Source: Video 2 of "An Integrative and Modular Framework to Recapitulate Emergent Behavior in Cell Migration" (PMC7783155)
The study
The authors film spheroids (compact 3D clusters) of the human glioblastoma cell line U87 placed on a coated surface, track single cells, and build a computer model of cell migration to compare with the films.

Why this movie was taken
It is part of the basic description of the migration assay, in which spheroids of different diameters (about 60-200 µm) are compared; this one is an example of the larger size class. Spheroids were put in Geltrex-coated wells under fresh serum-free medium and attached within about half an hour; cells leaving a spheroid are confined to the coated surface. No drug treatment is mentioned for this movie. Single panel, bright field, 10× objective. The cells carry a nuclear H2B-GFP marker, but no fluorescence is shown here. One frame every 10 min; the printed clock (h:min) runs from 00:00 to 22:50. Scale bar 100 µm.

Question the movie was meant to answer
What do the cells of a larger spheroid do over about a day on this surface, and how does the spheroid as a whole change?

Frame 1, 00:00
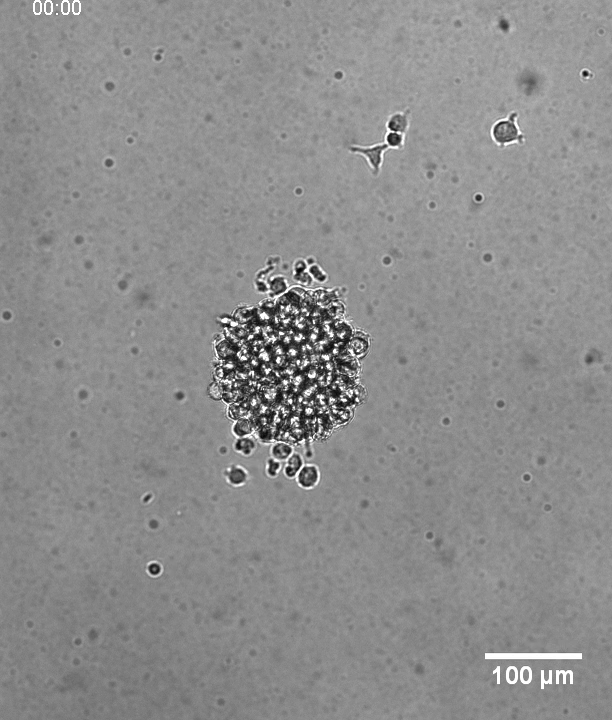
The system is a cluster of U87 glioblastoma cells, about 155 µm across, in which cells hold to one another while those at the base can grip the Geltrex coat. Geltrex is rich in laminin and collagen IV, which such cells typically bind through integrins. Actin-driven protrusions then extend, adhesions form under them and actomyosin pulls the body forward, so a cell leaves when traction on the matrix outcompetes cohesion with its neighbours. With no serum added, matrix adhesion and signals from the cells themselves probably dominate. The film asks whether cells leave singly or as a sheet, in which directions, and whether the spheroid flattens or disperses as it loses them.

At the start the spheroid is still compact and almost circular. Its cells are piled in several layers, which scatter light into a dense, grainy texture, and those at the rim are mostly round, with only a few short projections and no outgrowth yet. The small rounded cells and fragments at two opposite edges were probably shed during handling, and some may be dying. Farther off, a cell touching a rounded pair has already spread into a pointed, branched shape and a lone cell has short processes, so the coat supports adhesion and the spheroid's own cells have probably only begun to engage it.

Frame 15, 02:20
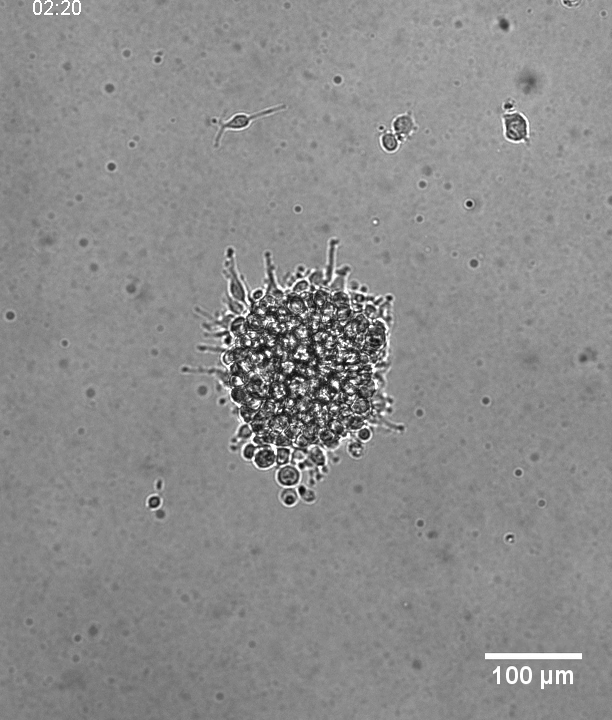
The spheroid has moved from attachment to probing the matrix, and it has begun to draw that matrix in: rim cells now send thin, roughly radial processes onto the Geltrex, while nearly all cell bodies stay in the cluster. For about the first hour the edge showed little outgrowth. Clear processes appeared by 01:30, and the longest now reach about 40-50 µm, several with swollen tips. This lag probably reflects the time rim cells need to form integrin adhesions and polarise outward. One cell on the upper flank has drawn its body into a spindle behind its process, probably an early step in leaving. The separate processes suggest individual exit rather than a sheet. The round cells at the lower edge stay rounded, so engagement is uneven.

Fine specks in the coat have crept toward the spheroid from opposite sides, by roughly 10 µm at 220-270 µm from its centre and less farther out. The coat therefore behaves as a soft layer being pulled inward, probably by adhesion and contraction of the cluster; glioblastoma spheroids in collagen also contract distant matrix before cells emerge (PMC11069407).

The branched cell beside the pair shows what a free cell can do: it stretched a tether from its neighbours, lost it, shortened, then became bipolar, travelling roughly 140 µm. Cohesion, not lack of motility, may be holding back the spheroid's cells, whose core has barely widened.

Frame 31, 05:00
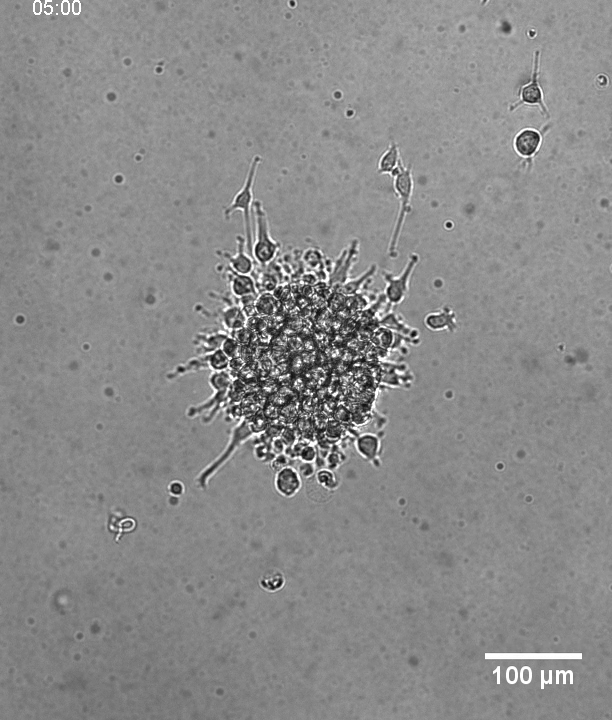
Rim cells are now turning probing into body movement: several bodies sit just outside the packed core behind outward processes, as expected if actomyosin contraction pulls on newly anchored adhesions. The same pulling shows in the coat, whose specks 220-270 µm from the spheroid's centre have moved another 17 µm or so inward, about 6-7 µm per hour. The cells remain separate rather than forming a sheet. A thick process of roughly 60-70 µm has grown from the lower-left rim, while others lengthen and retract, so many probes do not commit. The core has hardly widened, and no spheroid cell can be confidently traced to full escape.

The branched cell just above the upper-left rim is not an escapee. It is the one that left the outlying pair; it travelled some 80 µm toward the spheroid, met a rim cell's process by about 03:40, then stalled and repolarised outward. The moving coat may have carried it for about a quarter of that path, so most was its own migration. The rim cell redirected and later shortened its process, perhaps through contact inhibition. The nearby pair likewise came from outside; its cells have spread, one extending a long process toward the spheroid. Attraction is possible, but chance encounters on a contracting coat would look similar. Many lower-edge cells remain rounded.

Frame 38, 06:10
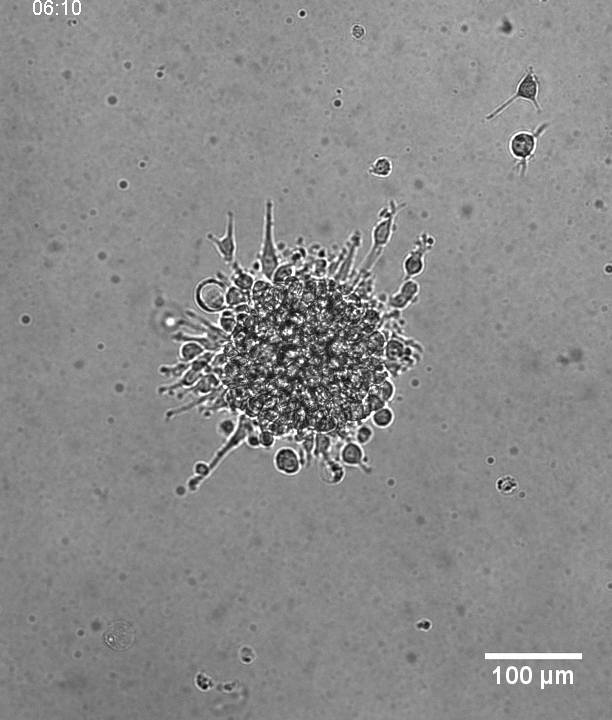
Near the spheroid, movement toward and away from the cluster now occurs side by side. The incomer above the upper-left rim moved back another 45 µm or so toward the cluster, dragging a long outward process that it released abruptly at about 06:00, so its outward repolarisation noted earlier did not become departure. The lower cell of the nearby pair likewise moved about 50 µm toward the rim once its process reached it, and its link to its partner then disappeared, leaving the partner rounded. The process probably anchored and pulled the body in, but contact with a rim cell does not prove attraction.

Against this flow, an upper-right rim cell has moved about 30 µm outward, with a thin tail still bridging to the spheroid at 05:50-06:00. This is the clearest exit attempt so far; a drifting rounded cell now obscures its base. The lower-left process persists while its cell body stays at the rim, so extension alone does not free a cell. More separate processes and bodies fringe the left side, yet the core has scarcely widened.

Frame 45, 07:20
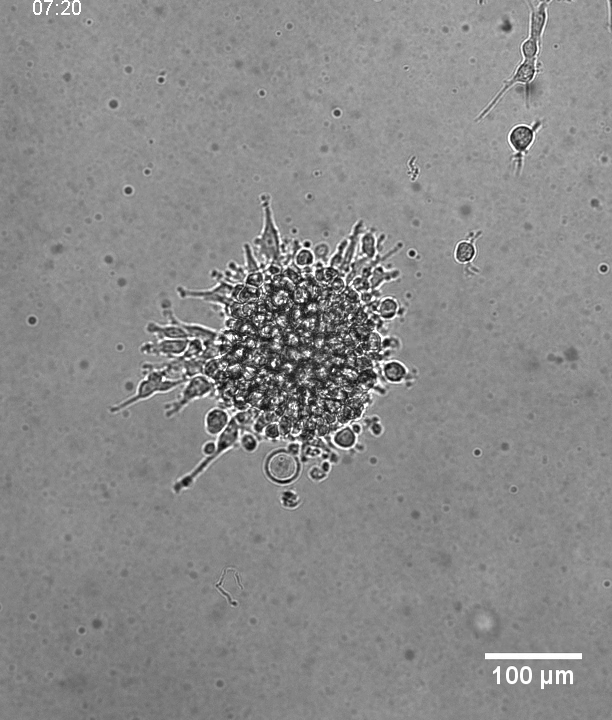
One cell has now completed an exit: the upper-right cell that had been bridged to the rim stretched a tail whose end stayed anchored beside the rim until 07:00, then released it by 07:10, rounded at once, and by 07:20 sat about 50 µm farther out than at 06:10. Rear release, not just forward extension, therefore seems to be the step that frees a cell. Its final rounding probably reflects loss of tension and weak adhesion after release, though preparation for division cannot be excluded.

The left flank is the most active front. Several bodies have slid outward along their processes, the farthest lying some 70 µm beyond the core, yet they keep trailing links and remain separate spindles. The lower-left cell's body has begun to emerge behind its long process, which stayed anchored throughout.

Both incomers kept moving inward. The upper-left one merged with the rim by about 07:00, and its remaining process has shortened. Exchange thus still runs both ways, and the core's width is essentially unchanged, so few cells have been lost relative to its mass. Meanwhile the coat keeps streaming inward at about 7 µm per hour near 220-270 µm from the centre, so cells leaving the spheroid climb against a matrix that carries them back.

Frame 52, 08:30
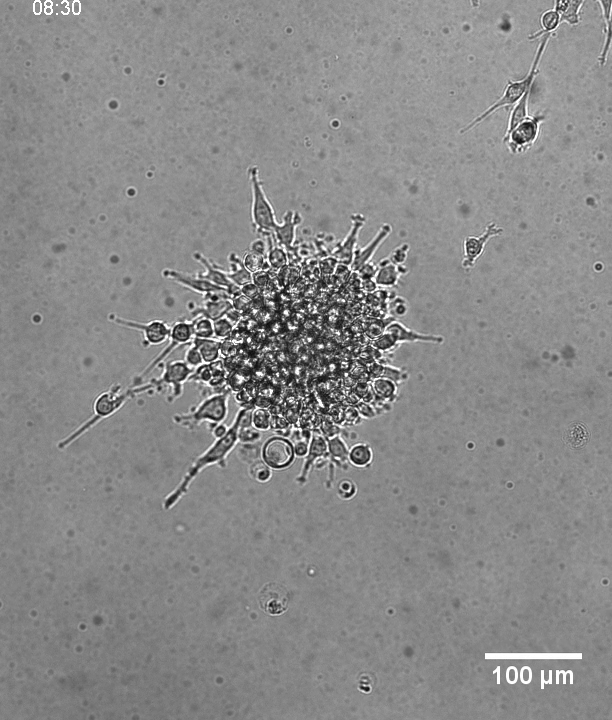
Outward migration now leads on the left, where one spindle cell has carried its body about 50 µm farther, mostly between 07:40 and 08:00, to roughly 120 µm from the core. It still trails a thin process toward the cells behind, so this is a near-exit. Slow progress followed by a quick advance suggests that tension builds against the anchored front until rear contacts yield. Behind it, several bodies have rounded into a file joined by processes, perhaps pausing as neighbours hold them. The upper cell and the lower-left cell also advanced some 20-30 µm without detaching.

Exit is becoming less one-sided: a process about 45 µm long has grown from the previously quiet right flank, and cells at the lower edge have spread.

The freed upper-right cell has put out new processes and elongated again without dividing, with little net travel. Its rounding was therefore probably transient retraction and repolarisation. Farther out, another cell migrated into contact with a rounded one. The core's width remains unchanged.

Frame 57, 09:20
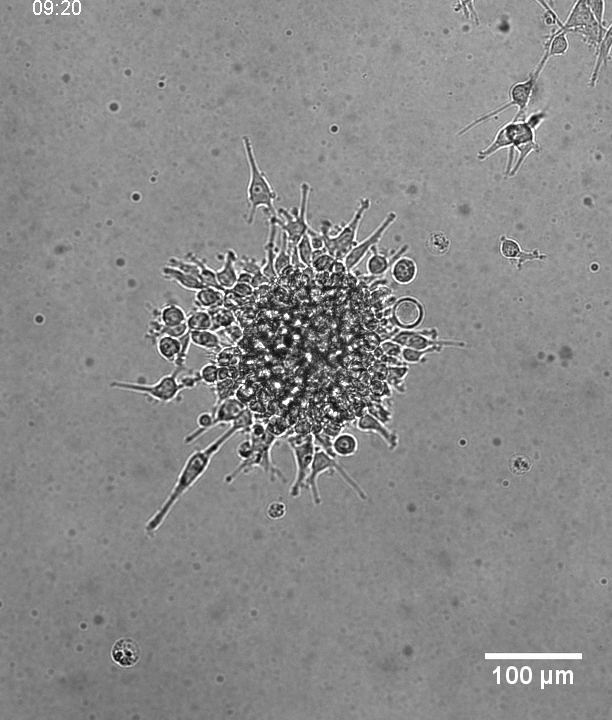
The left front has partly collapsed back toward the spheroid. The farthest spindle cell crept outward until 08:50, but its leading process shortened sharply by 09:00. The cell then rounded, still tethered to the cells behind, and by 09:20 had left its outlying spot. It is most likely the lower of two round cells now beside the left group, a recoil of some 110 µm. Contractile tension apparently broke the front adhesion before the rear link, the reverse of the upper-right cell's release, so my near-exit was not a committed departure. The leader of the rounded file also lost its outward process by 08:50.

Elsewhere anchorage holds. The lower-left body advanced roughly 35 µm behind its gripping tip, the upper cell about 20 µm, with a follower extending behind it. New spindles along the lower and right edges make outgrowth nearly radial. The freed upper-right cell, repolarised, travelled another 35-40 µm or so outward. The core remains largely unchanged.

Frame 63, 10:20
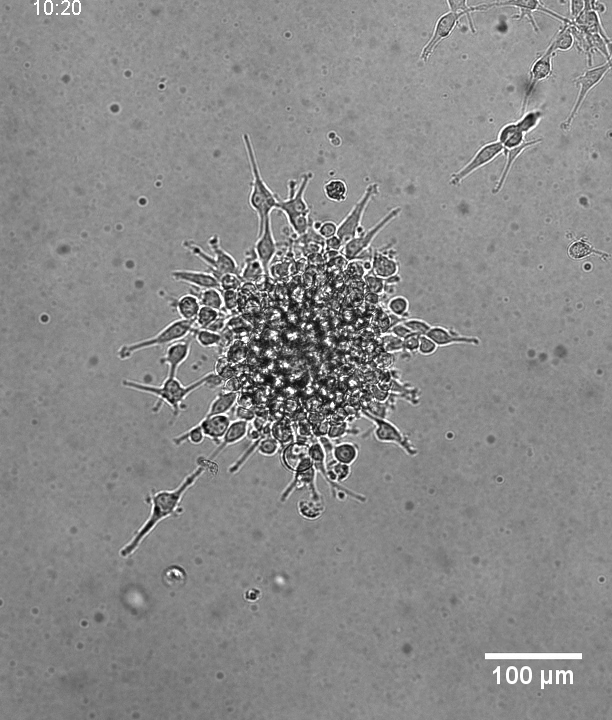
The spheroid's left front is rebuilding after its collapse, so that recoil was a reset and not the loss of those cells. The lower of the two rounded cells put a process down to the anchored left cell by 09:30 and elongated along it. A second cell in the group repolarised outward from about 10:00 and is now a spindle nearly 80 µm long. Probably renewed actin extension and fresh adhesions restored their grip.

Cells also line up behind leaders. At the top, a rim cell linked to the outlying cell by a process has pulled its body off the rim, while the outlying cell itself stalled. On the right flank, several bodies follow a leader that advanced roughly 25-30 µm. These contacts may guide followers but also restrain leaders.

The lower-left cell moved about 40 µm with its tip, yet a faint strand may still tether it. The freed cell, untethered, covered about 70 µm, mostly after 09:50. The core's width still shows little change.

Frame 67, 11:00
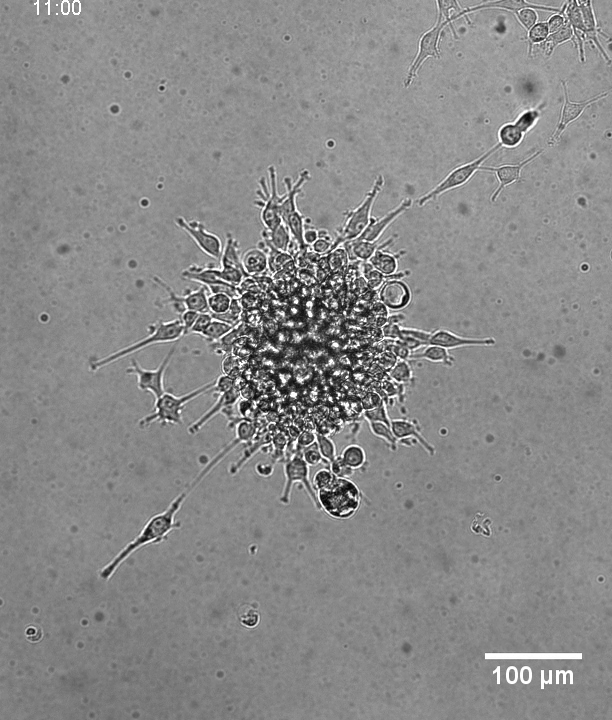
Leading cells around the spheroid gain and lose ground independently, depending on whether their front grip outlasts the rear link. At the top, the outlying cell failed: its long process thinned by 10:40 and was gone by 10:50. Its body fell back about 20 µm onto its follower, and the pair now bears several short fingers, as if probing afresh. As on the left earlier, contractile tension probably broke the front adhesion.

Elsewhere the fronts hold. The left and lower-left tips each advanced about 30 µm, and an upper-left spindle has drawn out almost clear of the rim. The strand behind the lower-left cell, uncertain before, is a real tether that reaches a rim cell and has stretched to roughly 80 µm, so this is not yet an exit. The freed upper-right cell has most likely reached the edge of the field.

Inward traffic resumes at the upper right, where an outside cell advanced about 35-40 µm and its tip nearly meets a lengthening rim process. The core remains unchanged.

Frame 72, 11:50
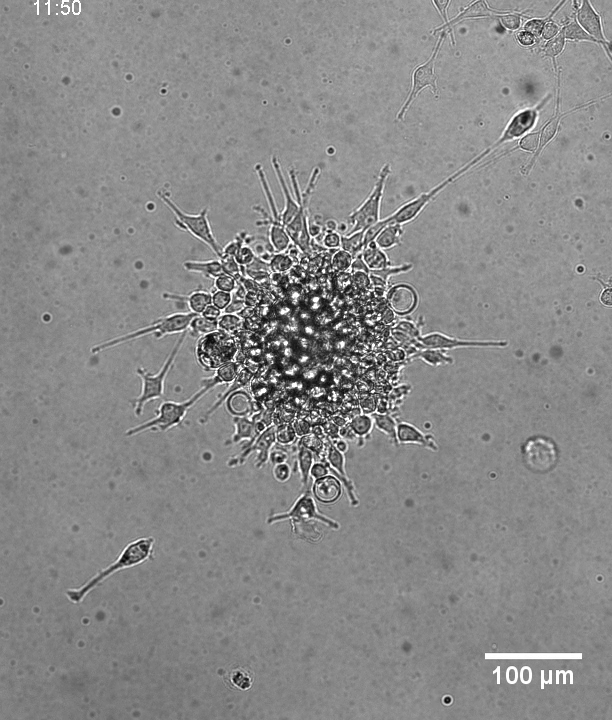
The spheroid has now shed a second cell by rear release: the lower-left leader kept its grip at the front and advanced about 35-40 µm while its tether stretched to roughly 120 µm, then lost the link between 11:40 and 11:50. Its body barely moved as the link went, so the tether was probably carrying little tension by then, or the front adhesion held the cell in place. It is now short-tailed and free.

The upper-right incomer did the opposite. Its tip met the rim process by about 11:10, and its body then slid about 65 µm inward to the rim, drawing out a tail of roughly 100 µm toward the outlying cells.

At the top, the collapsed pair turned its short fingers into several long outward processes, restarting the exit. A lower-edge cell moved about 40 µm out behind a broad, forked front, still linked to a follower. The left leader stalled, and the upper-left spindle remains tied to the rim.

The core keeps its width, so losses are still small, but the coat around it does not keep still: specks that began 270-310 µm from the centre, on opposite sides, now lie about 60-65 µm nearer. The spheroid has therefore contracted its surroundings strongly, and a cell that merely holds its place here is advancing over the coat.

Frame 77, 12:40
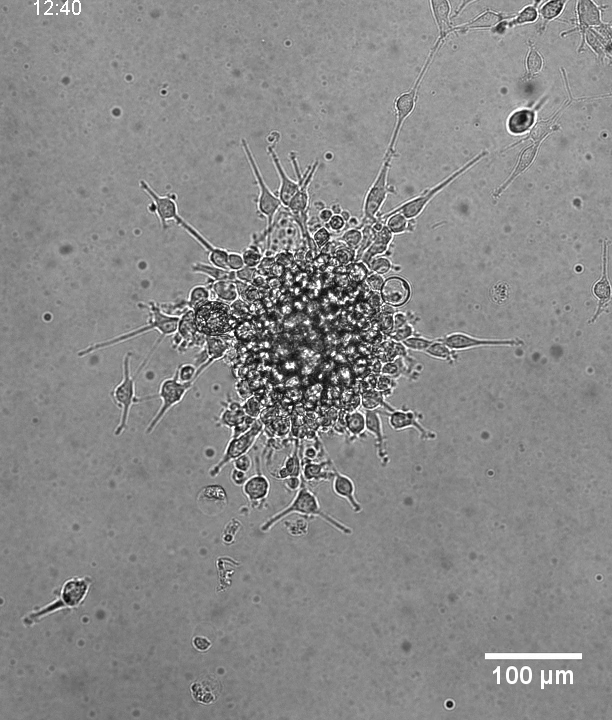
Release has left the lower-left cell a fast, independent migrator: its body covered about 75 µm in 50 min while the front gained about 50 µm, so the body is catching up with its leading process and rounding, still led by a gripping tip.

Contact keeps reshaping the others. At the upper right, the incomer's long rear link to the outlying cell was lost by 12:20; that cell rounded, probably as tension dropped. Nearby, a rim cell's process met the tip of a second outside cell by 12:30, after that cell had advanced about 35 µm, so another bridge now spans the gap. On the left, two neighbouring cells touched around 12:20-12:30 and then pointed away from the spheroid in near-parallel, the inner one having withdrawn its earlier front; contact inhibition could explain this.

The restarted top group has spread into separate spindles, and the upper-left cell has drawn out a tether of about 70 µm. The lower forked cell widened its grip without advancing. The core keeps its width.

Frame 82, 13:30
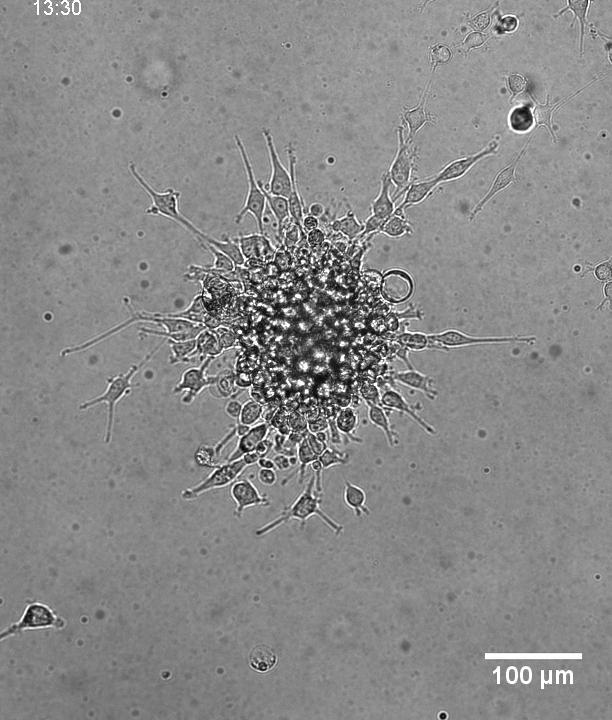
The spheroid now appears to release a third cell, again from the rear: a lower-edge spindle stayed linked to the rim until 13:20, then by 13:30 its tail was gone and it had shortened into a compact body with short fingers. Lower-left of the core, another spindle's tip advanced roughly 40 µm with a follower close behind.

At the upper right, a rim cell's long process held its ground while the body slid about 65 µm along it, as expected if contraction pulls the body toward a stable front adhesion. Beside it, another rim cell moved about 45 µm along the bridge toward the incoming cell, while a rounded outer cell lies farther inward; bridges thus carry traffic both ways.

On the left, the touching pair separated. The inner cell rounded and fell back about 20-25 µm toward the core, losing their link by 13:30, so its outward turn noted earlier did not last. The outer one branched without advancing. The free lower-left cell slowed, spread and reached the field edge. The core keeps its width.

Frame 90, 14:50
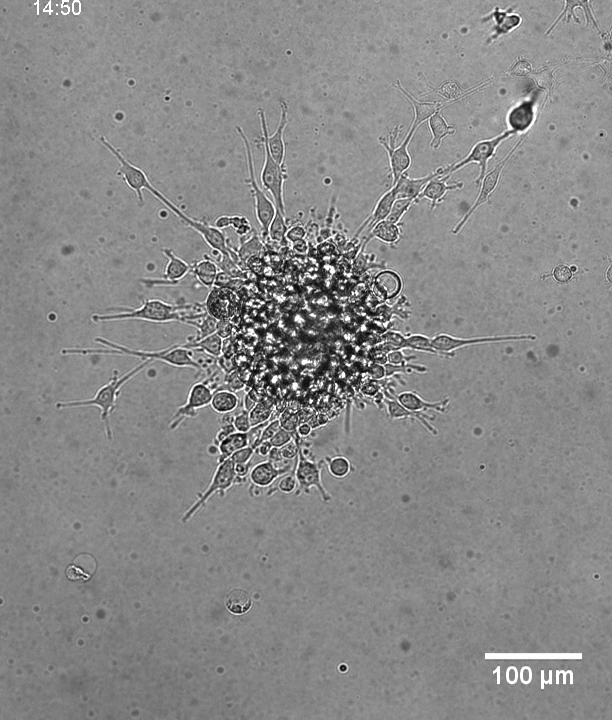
Detachment does not guarantee dispersal: the lower-edge cell that appeared free at 13:30 extended outward by roughly 15-20 µm until about 14:20, but by 14:40 what is most likely the same cell had rounded and moved back, ending about 45 µm nearer the core. It probably lost its front grip and was pulled in by a tether too thin to see, which would make its earlier release doubtful. The neighbouring forked cell also withdrew one arm and fell back some 35-40 µm, mostly by 14:20, so this edge has partly retreated. The lower-left escapee, by contrast, left the field.

The coat moved inward too, by about 10 µm within 220 µm of the centre and 5 µm farther out, which is too little to explain those retreats and must come chiefly from continued pulling by the attached cells.

Elsewhere fronts hold against it. The upper-left leader advanced about 40 µm, drawing its follower along, and the top cells moved out in file. A new spindle emerged on the left, while the right leader's tip stayed fixed.

At the upper right, a rim cell's body moved another 25-30 µm outward and others branched beside the bridge, broadening it into a multicellular stream. The core's width is unchanged.

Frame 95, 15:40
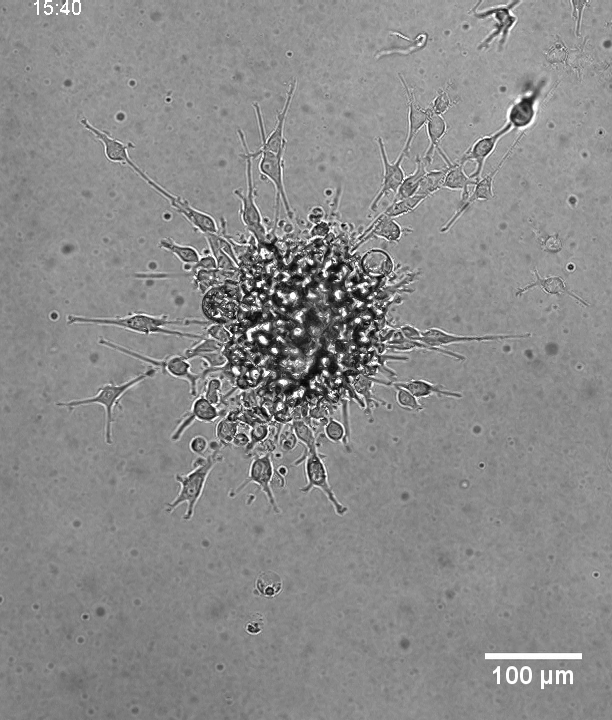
The lower edge has recovered from its partial retreat by re-gripping the matrix. A rounded cell there spread in place into a branched shape by 15:30, while the forked cell narrowed and pushed its tip about 20 µm outward. Beside them, the lower-left spindle moved its body roughly 30 µm out, then drew in its long front and splayed into short fingers by 15:30. Its rear is now close to losing the rim, but a thin tether could remain. The followers behind these leaders stayed rounded near the core, and another round cell moved about 35 µm inward, so only anchored cells gained ground.

The upper-left leader and follower again advanced together, some 25-30 µm. On the left, one spindle's tip gained about 25 µm, while its neighbour lost a long process and rounded.

At the upper right, a side cell joined the bridge, making a continuous chain, as links to outlying cells disappeared. The core keeps its width; its coarser texture may reflect surface rearrangement or a focus shift.

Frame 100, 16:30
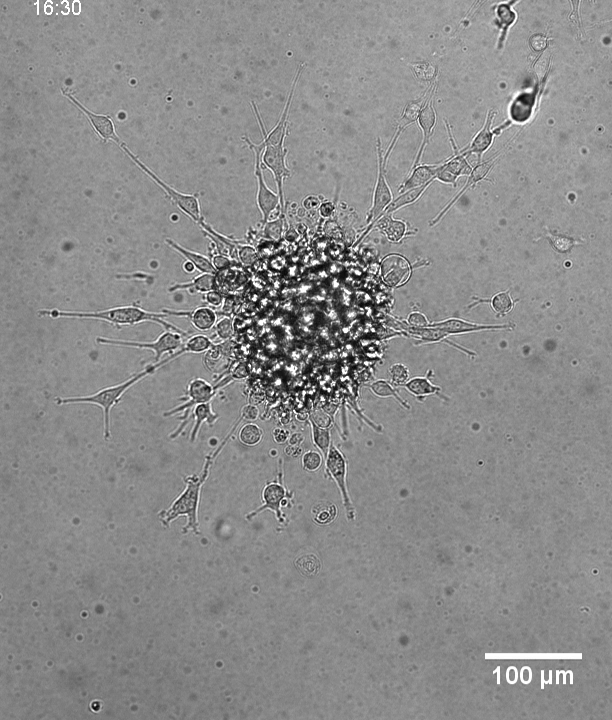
The spheroid's radial files are lengthening where both the front grip and the rear links hold. The upper-left leader advanced another 25-30 µm, still roped to its follower, and at the top a follower moved about 25 µm up to its leader. The lower-left spindle compacted by about 16:10, then elongated again some 20 µm farther out. Its thin tail still reaches the rim, confirming the tether I suspected, so it has not left. The branched lower-edge cell moved about 25-30 µm outward with no visible link, but earlier recoil there argues against calling it free.

On the right, the leader's tip withdrew 15-20 µm as its body slid forward, probably contraction exceeding front grip. An outside cell beyond it rounded and jumped about 35 µm inward by 15:50, then crept closer, as if a front link pulled it after its other processes let go.

The upper-right stream mostly stalled. Loose round and granular bodies at the lower edge are probably weakly attached or dying. The core keeps its width.

